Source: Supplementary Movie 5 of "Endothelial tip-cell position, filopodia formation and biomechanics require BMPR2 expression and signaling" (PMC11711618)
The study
The authors ask what the BMP type II receptor BMPR2 does in human endothelial cells during angiogenesis. They compare EA.hy926 endothelial cells with normal BMPR2 (wt) to a CRISPR/Cas9 line with reduced BMPR2 (+/-), in flat culture and in 3D gels.

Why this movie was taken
It is the mosaic version of the 3D spheroid assay. The two cell types were labelled separately with cytosolic CellTracker dyes, wt green and +/- magenta, mixed 1:1, coated onto Cytodex 3 microcarrier beads, embedded in fibrin gel and covered with endothelial activation medium. Green and magenta are overlaid on a grey transmitted-light image; where both colours overlap strongly the overlay looks white. The dyes mark which cell type is which, not a protein. Four fields are shown in a 2 x 2 layout, all with the same mix. The supplement says one image every 6 h for 64 h, but about 17 distinct frames would fit a shorter interval, so the interval is unsure. No clock or scale bar is visible in the frames checked.

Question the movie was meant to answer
When both cell types share one spheroid, how does each behave over time, and where are its cells found?

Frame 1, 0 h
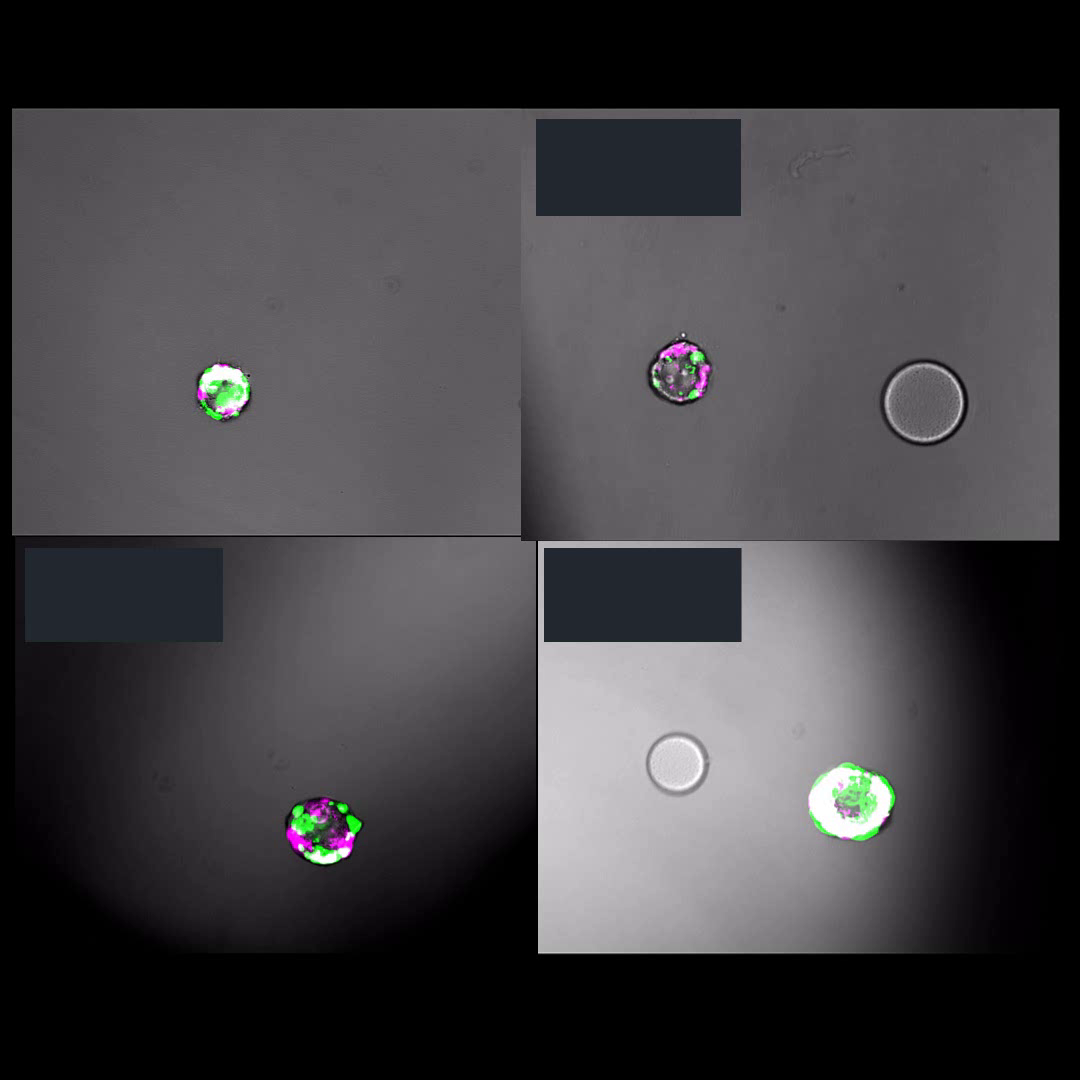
Each coated bead acts as a stand-in for a parent vessel wall: endothelial cells cling to its surface, surrounded by fibrin, the provisional matrix that forms in wounds. In such assays, growth factors in the medium prompt some cells to loosen from their neighbours, extend protrusions, loosen or digest the fibrin and lead outward, while followers stay attached behind them. BMPR2 pairs with type I receptors to pass BMP signals to SMAD1/5 and to the cytoskeleton, so losing part of it could alter adhesion, migration or the choice between leading and following. Mixing wt and +/- cells puts both in the same matrix and medium, where they can compete or cooperate, and asks which ones invade and which stay on the bead.

At the start, the cells are attached but have not invaded: all four coated beads keep compact outlines, with no sprouts in the gel. Both genotypes share each surface in patches, and coverage varies from sparse to nearly complete. Fully overlapping signal probably means stacked or very bright neighbours, so genotype cannot be read there. One wt cell bulges from the lower-left bead, which may be just a rounded, loosely spread cell. Two bare beads carry no cells and should produce no sprouts of their own.

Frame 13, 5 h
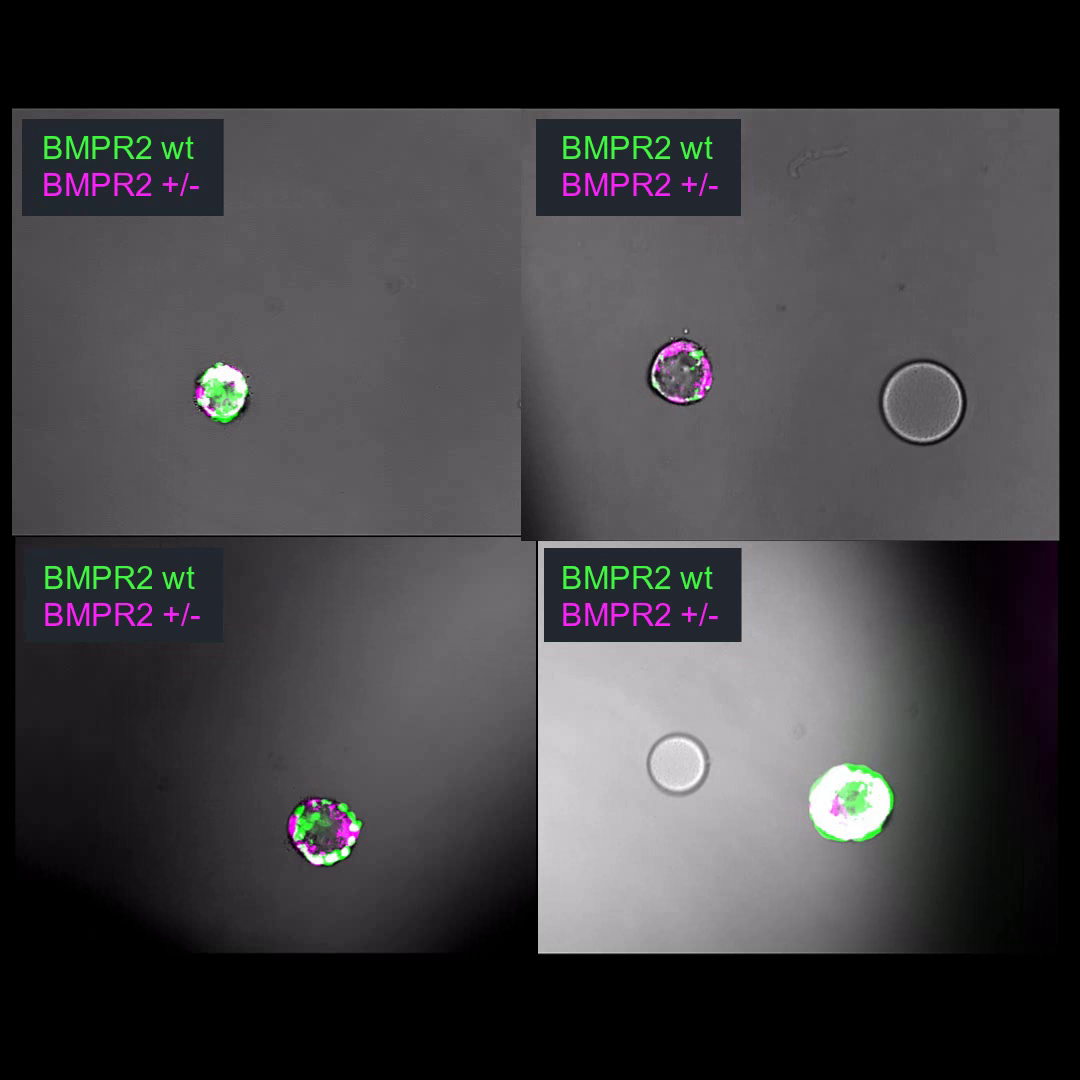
The cells are still settling on their beads and rearranging there, and neither genotype has invaded the fibrin. On the upper-right bead, rounded cells give way to a thinner, smoother rim with long stretches of +/- cells, as expected when cells flatten, extend their integrin contacts and join neighbours. On the lower-left bead, the wt bulge has shrunk to a small nub, and +/- signal now occupies much of the flank beside it. This favours the earlier reading of a loosely spread cell over an emerging sprout, although the cell could have flattened, moved or partly detached. Patches of both genotypes have shifted around this bead, so the cells are probably crawling over it, but this is only the second image taken, about 6 h after the first, which is too coarse to follow individuals.

The densely coated lower-right bead also has a slightly smoother outline, and its overlapping signal still hides genotype. The lack of sprouts fits a lag while cells spread, form junctions and probably begin making matrix-degrading proteases. No wt or +/- advantage in invasion is visible yet.

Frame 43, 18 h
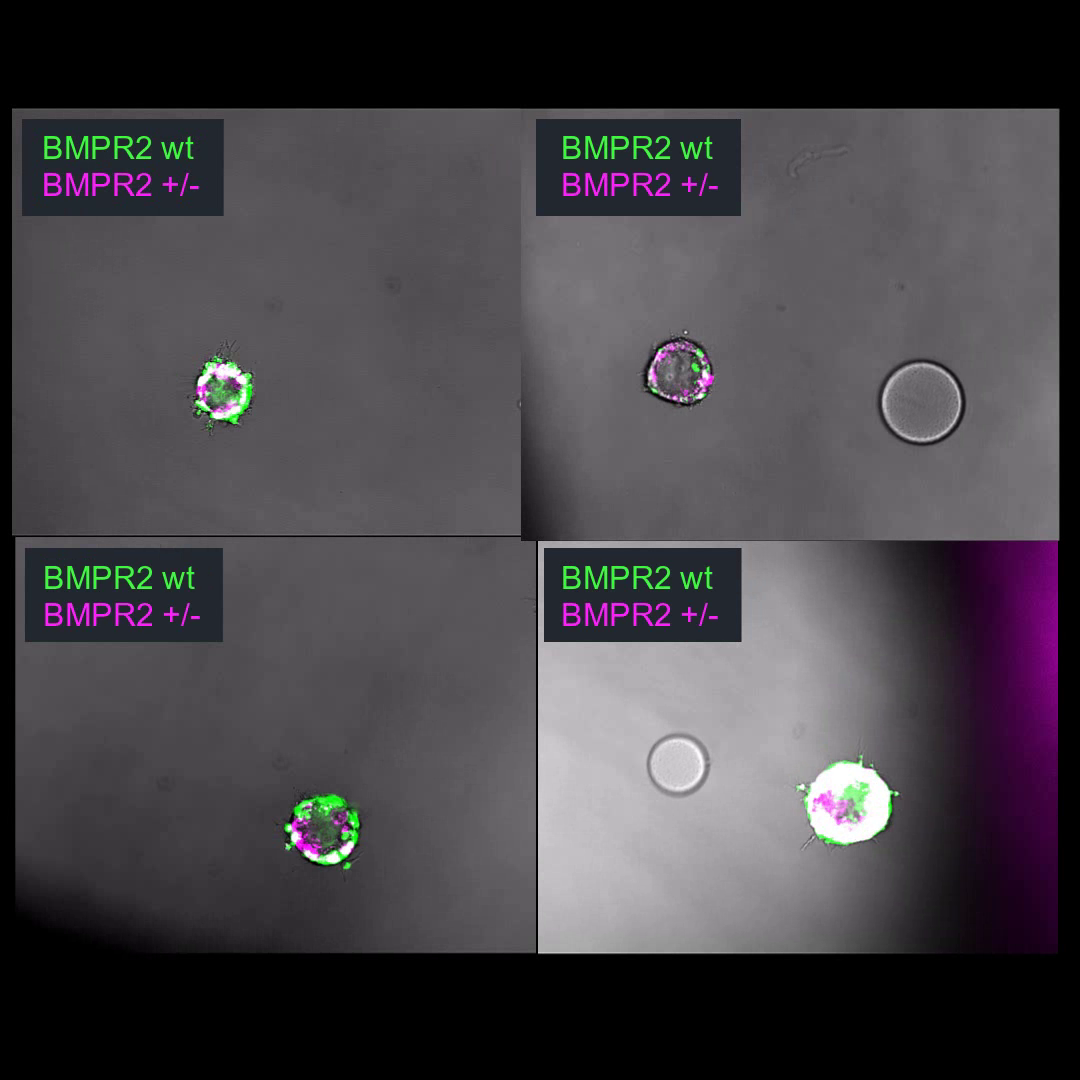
The endothelial cells have begun to invade. None had sprouted at 5 h; the next image, shown from about 13 h, has short protrusions reaching into the fibrin from three of the beads, and by 18 h they are longer and more numerous. Invasion therefore starts somewhere within that gap of roughly 6 h. This lag fits cells first spreading, then building actin-driven processes that grip fibrin through integrins and probably loosen it with proteases.

Where the dye allows genotype to be read, the cells projecting outward are mostly wt: small wt-labelled tips or cell bodies stand off the two lower beads and the upper-left one. On the lower-left bead, wt signal now dominates the upper rim, while +/- signal lies mainly along the inner and lower-left surface. The upper-right bead, richest in +/- cells, has only a few short spikes, and its continuous +/- stretches have become patchy, perhaps through cell retraction or dye gathering in vesicles.

This hints at a wt lead, but the finest processes hold too little cytosol to show dye, so +/- cells may own some. No multicellular sprout is clear yet.

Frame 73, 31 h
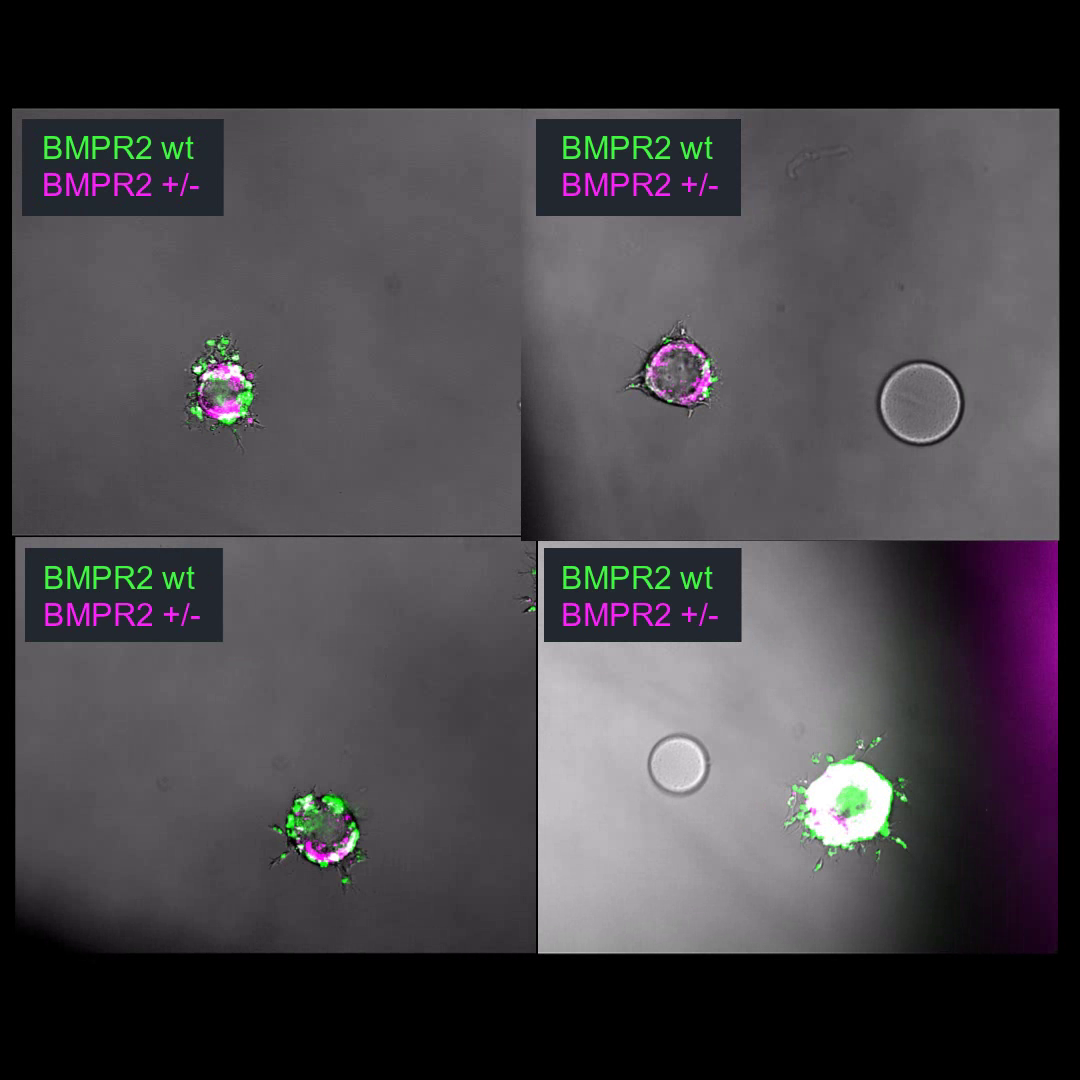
The endothelial cells are moving from probing the fibrin to invading it, with wt cells mainly in front. Above the upper-left bead, processes that carried little or no dye at 18 h now hold a cluster of wt-labelled bodies. Near the edge of the lower-left field, where fine undyed processes had entered from a neighbouring spheroid, a wt body fills one process and a +/- body sits just behind the tip of another. In these places, thin protrusions probably grip and loosen the fibrin before actomyosin pulls the dye-filled cell body forward. The lower-right bead now has wt bodies around most of its edge, some nearly separate from it.

Most readable +/- signal stays on the beads, including an arc along the lower-left bead's lower rim. Besides the neighbour's +/- leader, a few small +/- spots lie outside the upper-left bead, so these cells are not excluded and can lead. Weaker leading, stronger bead attachment or competition with wt cells could explain the bias; unequal dye brightness may exaggerate it.

The +/- rich upper-right bead has sprouted longer, mostly dye-poor processes. A small wt patch lies in the left one, while the genotype of the others remains unclear. Its +/- rim is again more continuous, so the earlier patchiness was not lasting retraction.

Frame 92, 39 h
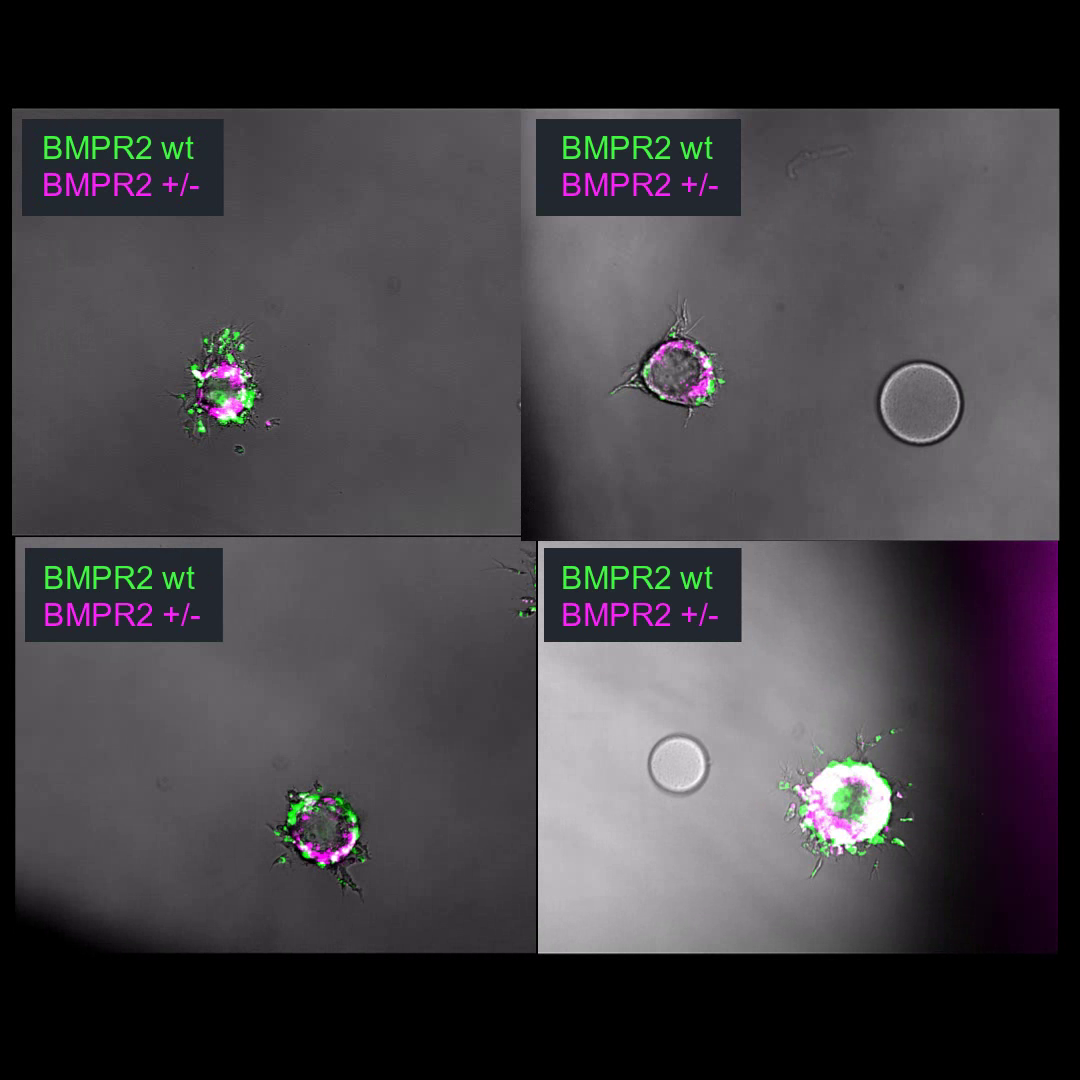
The endothelial cells are extending their invasion, and +/- cells now take a clearer, though still minor, part. Wt bodies remain the commonest dyed cells in the fibrin: the cluster above the upper-left bead reaches farther out, and a wt tip advances from the lower-right bead. Yet a +/- spot now lies well clear of the upper-left bead, +/- spots line a process of the spheroid neighbouring the lower-left field, and +/- or mixed bodies stand off the lower-right bead's left flank. This weakens any idea that low BMPR2 blocks invasion, and fits fewer, later or shorter excursions.

Below the upper-left bead, a small body sits apart where a process had reached, perhaps a cell that lost its link to followers, or a rounded, dying one.

The lower-right bead's overlapping signal has receded, exposing +/- cells. The wt channel's haze over the cell-free gel drops at the same time, so dimmer wt signal in this image probably contributes, and no biological change need be inferred. The upper-right bead's processes lengthen and begin to declare their genotype: wt patches sit at the tip of the left one and at the base of the upper ones, and a wt body bulges from the right side. The rest carry little dye, so dye counts may still miss real invaders.

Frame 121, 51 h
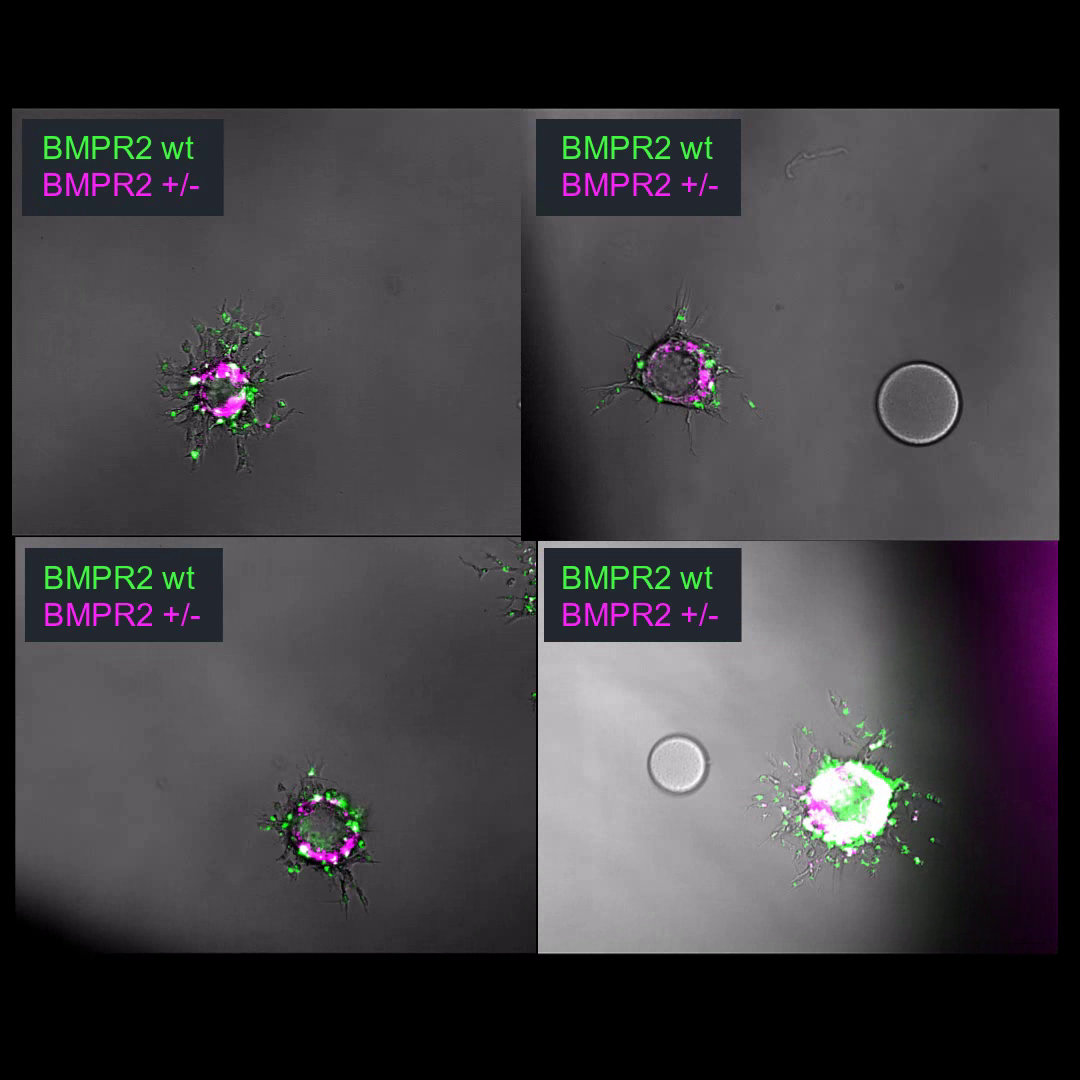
The mixed endothelial cells are sorting by position: wt cells keep moving into the fibrin while most readable +/- cells stay on the beads. The upper-right bead is the most telling, because wt bodies now sit farther out in its upper and left processes, about two-fifths of its readable wt-only dye lies off the surface, and none of its readable +/- dye does. From its right side a wt cell, last seen as a bulge, stands apart by 44 h with a thin extension at each end and no visible link to the bead, and has moved farther by 51 h. Even on a +/- rich bead, then, the readable invaders are wt.

Around the upper-left bead, wt bodies spread outward on longer processes and the bead surface becomes more purely +/-, as expected if wt cells leave, though dye loss could add to this. The formerly isolated body's place holds an elongated cell by 44 h and a process joined to the bead by 51 h, so survival and rejoining look likelier than death. The lower-left bead keeps its +/- arc.

The lower-right bead's overlapping signal is strong again, but so is the wt-channel haze over empty gel, so this does not show cells returning. A few +/- or mixed spots remain outside, so the bias is still incomplete. Many invaders look spaced out, suggesting loose migration, although dye-poor followers could link them.

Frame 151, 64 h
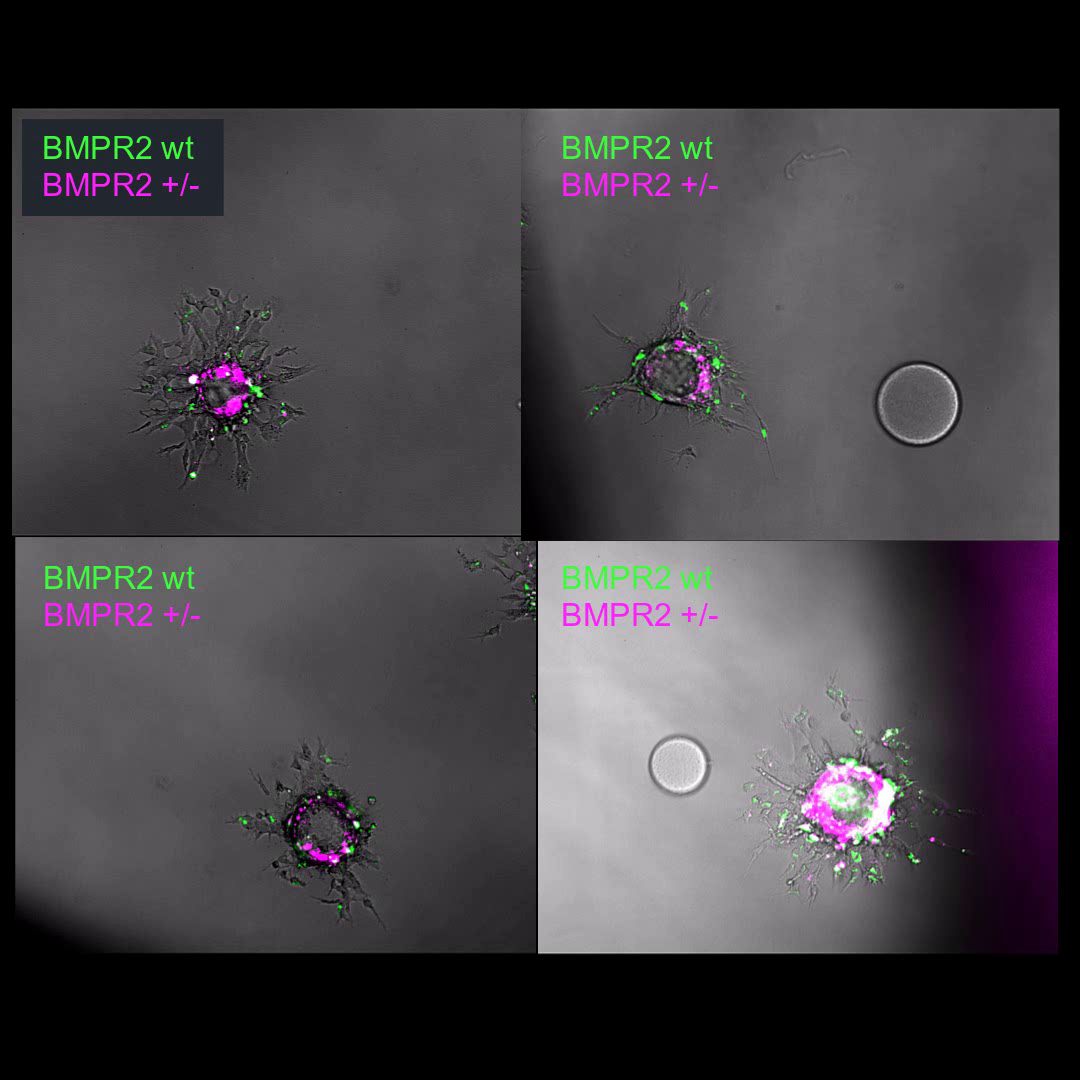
The endothelial cells are turning separate probes into a broad invasive crown, which widens in every image through 64 h; around the upper-left bead, the area of gel they occupy nearly doubles after 51 h. Wide cell bodies there now lie nearly end to end back to the surface, so the 51 h suggestion of loosely spaced migration was partly a dye effect: dye-poor cells fill the gaps. Real separation also occurs, since an undyed spiky cell sits alone below the upper-right bead where a long process had reached. The wt cell that had left this bead's right side travels on, unattached, to about three bead radii from its centre by 56 h, then slows; by 64 h thin processes run between it and the bead's outgrowth, so separation may be temporary.

Wt dye in many invaders around the left-hand beads has faded to small spots, probably through division, leakage or packing into vesicles, though readable wt dye does not decline around the upper-right bead. Many invaders therefore have no readable genotype, and the dyed ones are still mostly wt. Readable +/- cells remain mainly on the beads, although the lower-left arc has fragmented and a +/- spot lies far from the lower-right bead. That bead now shows a +/- ring as wt-channel brightness drops, so the ring may have been there earlier under overlapping signal.

Overall, the mosaic favours wt invasion and +/- retention, without absolute exclusion; why remains untested here.

